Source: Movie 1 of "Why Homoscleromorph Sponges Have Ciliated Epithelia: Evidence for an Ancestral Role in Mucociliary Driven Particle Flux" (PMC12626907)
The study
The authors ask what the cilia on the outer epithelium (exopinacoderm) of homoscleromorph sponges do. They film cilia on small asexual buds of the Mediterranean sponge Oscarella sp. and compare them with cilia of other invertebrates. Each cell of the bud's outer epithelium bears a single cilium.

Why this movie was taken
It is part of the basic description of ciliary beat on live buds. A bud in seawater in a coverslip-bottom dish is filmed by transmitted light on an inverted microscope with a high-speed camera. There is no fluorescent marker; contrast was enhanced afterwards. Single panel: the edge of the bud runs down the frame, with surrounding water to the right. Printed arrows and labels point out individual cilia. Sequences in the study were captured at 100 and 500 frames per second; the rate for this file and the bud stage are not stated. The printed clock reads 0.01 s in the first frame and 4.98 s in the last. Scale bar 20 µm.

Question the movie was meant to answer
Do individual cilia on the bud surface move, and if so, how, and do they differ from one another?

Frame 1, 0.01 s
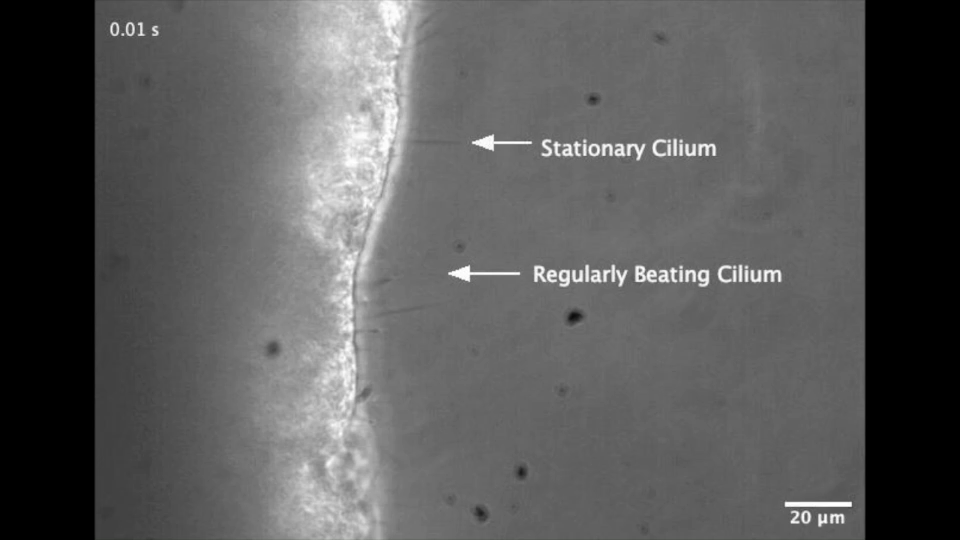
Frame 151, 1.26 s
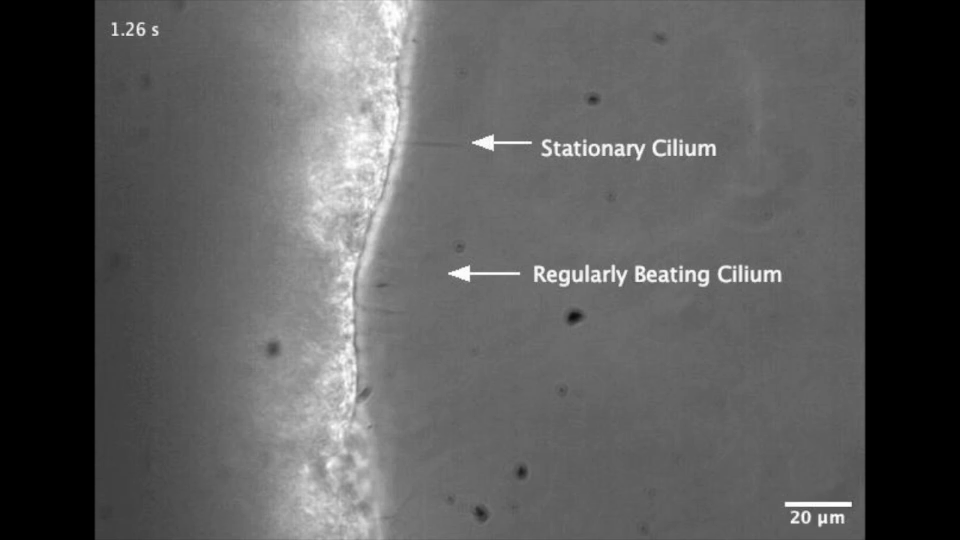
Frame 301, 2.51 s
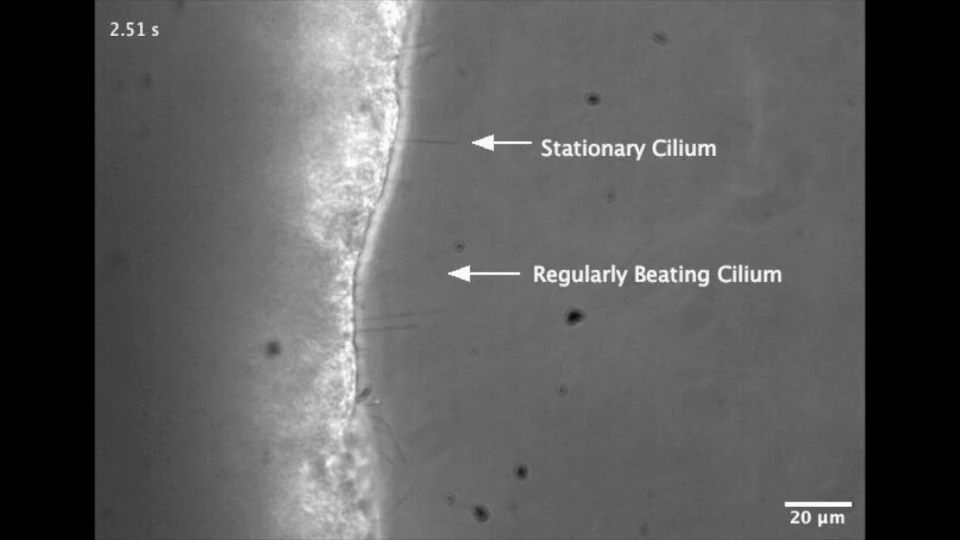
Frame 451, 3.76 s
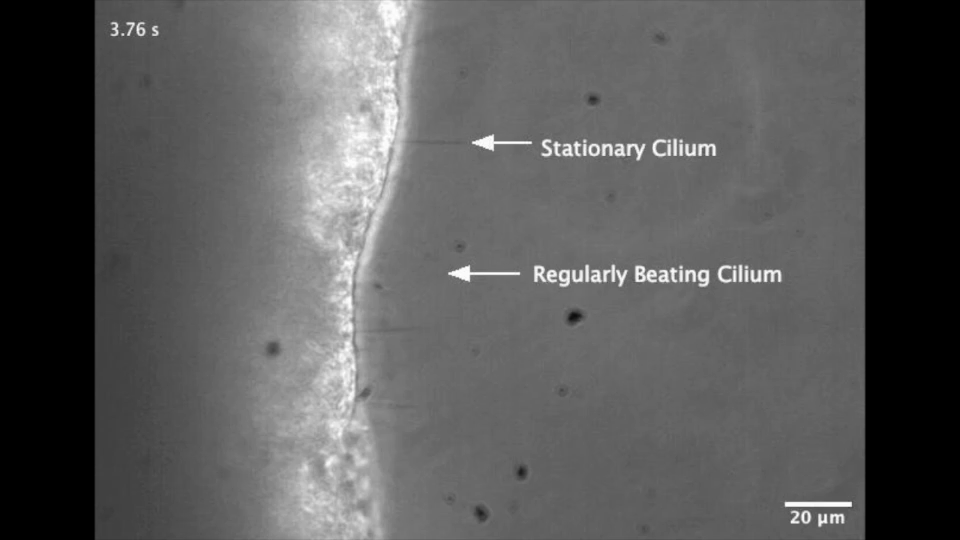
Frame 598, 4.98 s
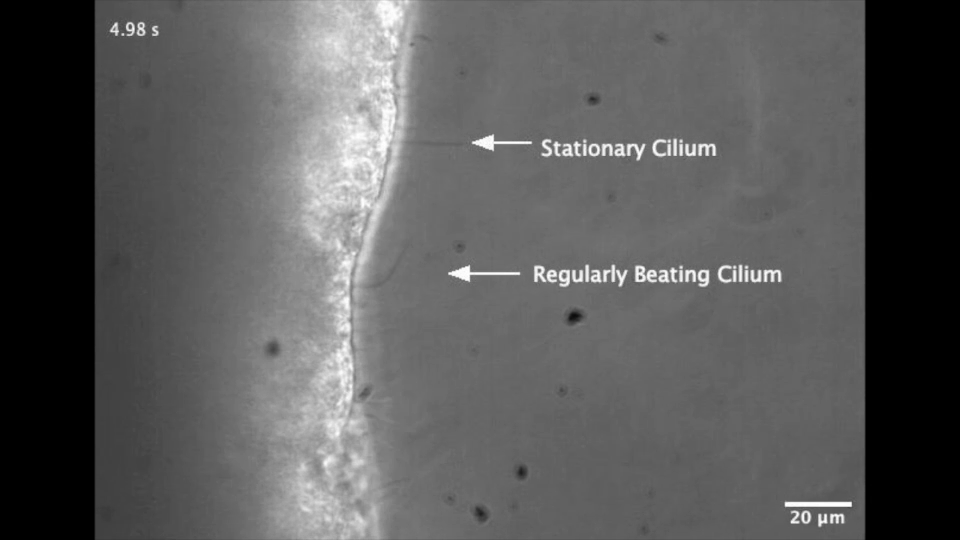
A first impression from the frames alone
Motile cilia on both sides of the stationary cilium mostly lean the same way along the bud surface. The regular beater curves toward the stationary cilium (2.57, 3.14, 3.43 and 4.98 s). The erratic cilium, on the opposite side, leans away from it (1.56, 1.84, 2.41 and 4.41 s). Described relative to the stationary cilium these look opposite, but along the epithelium they point the same way, and cilia farther beyond the erratic site often slant that way too. The stationary shaft stays close to the surface normal, so a simple steady flow bending every cilium is not obvious. A shared bend bias without a shared beat phase would suggest tissue-level polarity of basal bodies, which would matter for net surface flow. There are exceptions: kinked or downturned shafts near 4.28 and 4.58 s, erratic-site shafts turned the other way at 4.81-4.98 s, and a far group near the lower bulge that appears to lean oppositely.

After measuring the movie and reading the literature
Most sponge-bud cilia sites lean one way
At the edge of one living sponge bud, four of seven sites of beating cilia lean one way along the surface, two show no clear lean and one leans the opposite way, which is too few to prove a shared direction here, although the authors show one by other means.

Each cell on the bud's outer surface carries one cilium. The first reader proposed that beating cilia on both sides of a motionless one mostly lean the same way along the surface, and that this suggests tissue polarity.

What is missing comes first. The claim needs basal-body orientation, flow on this bud and more buds; none can be had from this file. I tried to read the stroke direction and could not. The movie's second half is the first half re-cropped, so there is one bud and five seconds.

The observation holds as a count: of seven beating sites, four lean up the frame (medians 10 to 36 degrees from the surface normal), two have no clear lean, and one cluster on the lower bulge leans down by 30 to 39 degrees. The stationary cilium stands at 5 degrees. Synthetic shafts tilted either way are recovered almost equally, and the signs of the five leaning sites survive splitting the clip, changing the threshold and changing the grouping. But four up against one down is what chance could give, so these sites alone do not show a shared direction.

The meaning is open. Shafts were caught in 17 to 73% of frames, and dark end-on spots show that part of the beat leaves the image plane, so the lean may partly reflect which phases are visible. A steady current fits poorly: the stationary cilium is nearly upright, the bulge cluster leans oppositely, and open water shows no drifting particles in a test that detects a single injected one. No phase locking was detected between separate sites, in 0 of 6 pairs, though an overlapping-row version had flagged two of four and no synchronous control existed. My best reading, about 55%, is that the four up-leaning sites share a stroke direction set at their bases. That rests mainly on the source paper.

The paper already makes the main point: aligned cilia on fixed Stage 4 buds, one-way bead tracks, and a beat called organized and unidirectional. Figure 3 and Figure S1 give frequencies only; the graphical abstract repeats the aligned cilia and bead tracks.

What remains is the opposed cluster, about 20 µm from a neutral neighbour. Adjacent fields of differing direction are known in mouse brain ventricles; I found none reported for sponges. Against it, the visible sweep did not reverse there, and a surface turned in depth or a lodged dark body could explain it. It is a lead for bead tracking across folds, not a finding.

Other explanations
1. Projection and visibility bias (about 20% as main cause). Only in-plane, in-focus phases are counted; shafts were found in 17-73% of frames and end-on spots occur. Cells with differing beat axes could give 4 up, 1 down and 2 neutral by chance. Not excluded.
2. Independent cell directions, with no shared polarity (about 15%). The 4-to-1 sign count does not exclude it; the paper itself shows unaligned cilia on Stage 1 buds and the stage of this bud is not stated.
3. Steady dish flow bending all cilia (about 7%). Against: the stationary cilium stands at +5 and the bulge leans oppositely; open water shows no drift, in a test that detects even one injected particle moving 3 px per frame at this contrast. Particle-free flow would be missed, and a stiff cilium may resist flow.
4. Slope or detector artefact (about 3%). Against: synthetic shafts, raw image angle, threshold and grouping checks.
For the opposed bulge cluster: a polarity boundary, a surface turned in depth, or deflection by the dark body lodged at row ~500 or by mucus. These cannot be separated here.

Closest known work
Nearest: PMC12626907 (source; opened). Same animal; common orientation in fixed buds and one-way flow. Left as new: a lean measured on 7 live sites, and one oppositely leaning cluster.
PMC11870595 (opened): mouse brain ventricle; adjacent domains with different ciliary directions; resembles the reversal, but multiciliated and with flow measured.
PMC5589754 (opened): sea urchin monocilia align with basal structures over development; other animal, basal structures imaged.
PMC4818920 (opened): among sponges only homoscleromorphs, including Oscarella, have all core planar polarity genes; no cilia measured.
PMC11393834 (opened): review; basal foot points in the stroke direction.
PMC2688036 (opened): Oscarella Wnt pattern around ostia; no ciliary direction in the passages read.
PMC2814853, PMC7200650 (abstracts only): tilted nodal cilia; coral ciliary vortices.

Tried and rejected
Second segment as a replicate: it is the same clip.
Sweep direction from kymographs: peaks near zero shift; skew changes with height at the regular site (up at 18 px, down at 40 px) and the bulge skews up at 18 and 28 px; no stroke direction claimed, and this does not support an opposed stroke.
Phase: in a check, 2 of 4 pairs exceeded the shuffled level (neighbours 1-2, 0.37 against 0.24; erratic-far top, 0.19 against 0.17), but their rows overlapped. With separate rows 0 of 6 ciliary pairs did (0.09-0.16). The empty-band control pair did (0.21 against 0.15), so shared image noise exists. No synchronous positive case was available, so this is absence of detected phase locking only.
First drift test had no positive control; replaced in a check.
Beat frequency: spectra broad and weak.
First detector run failed.

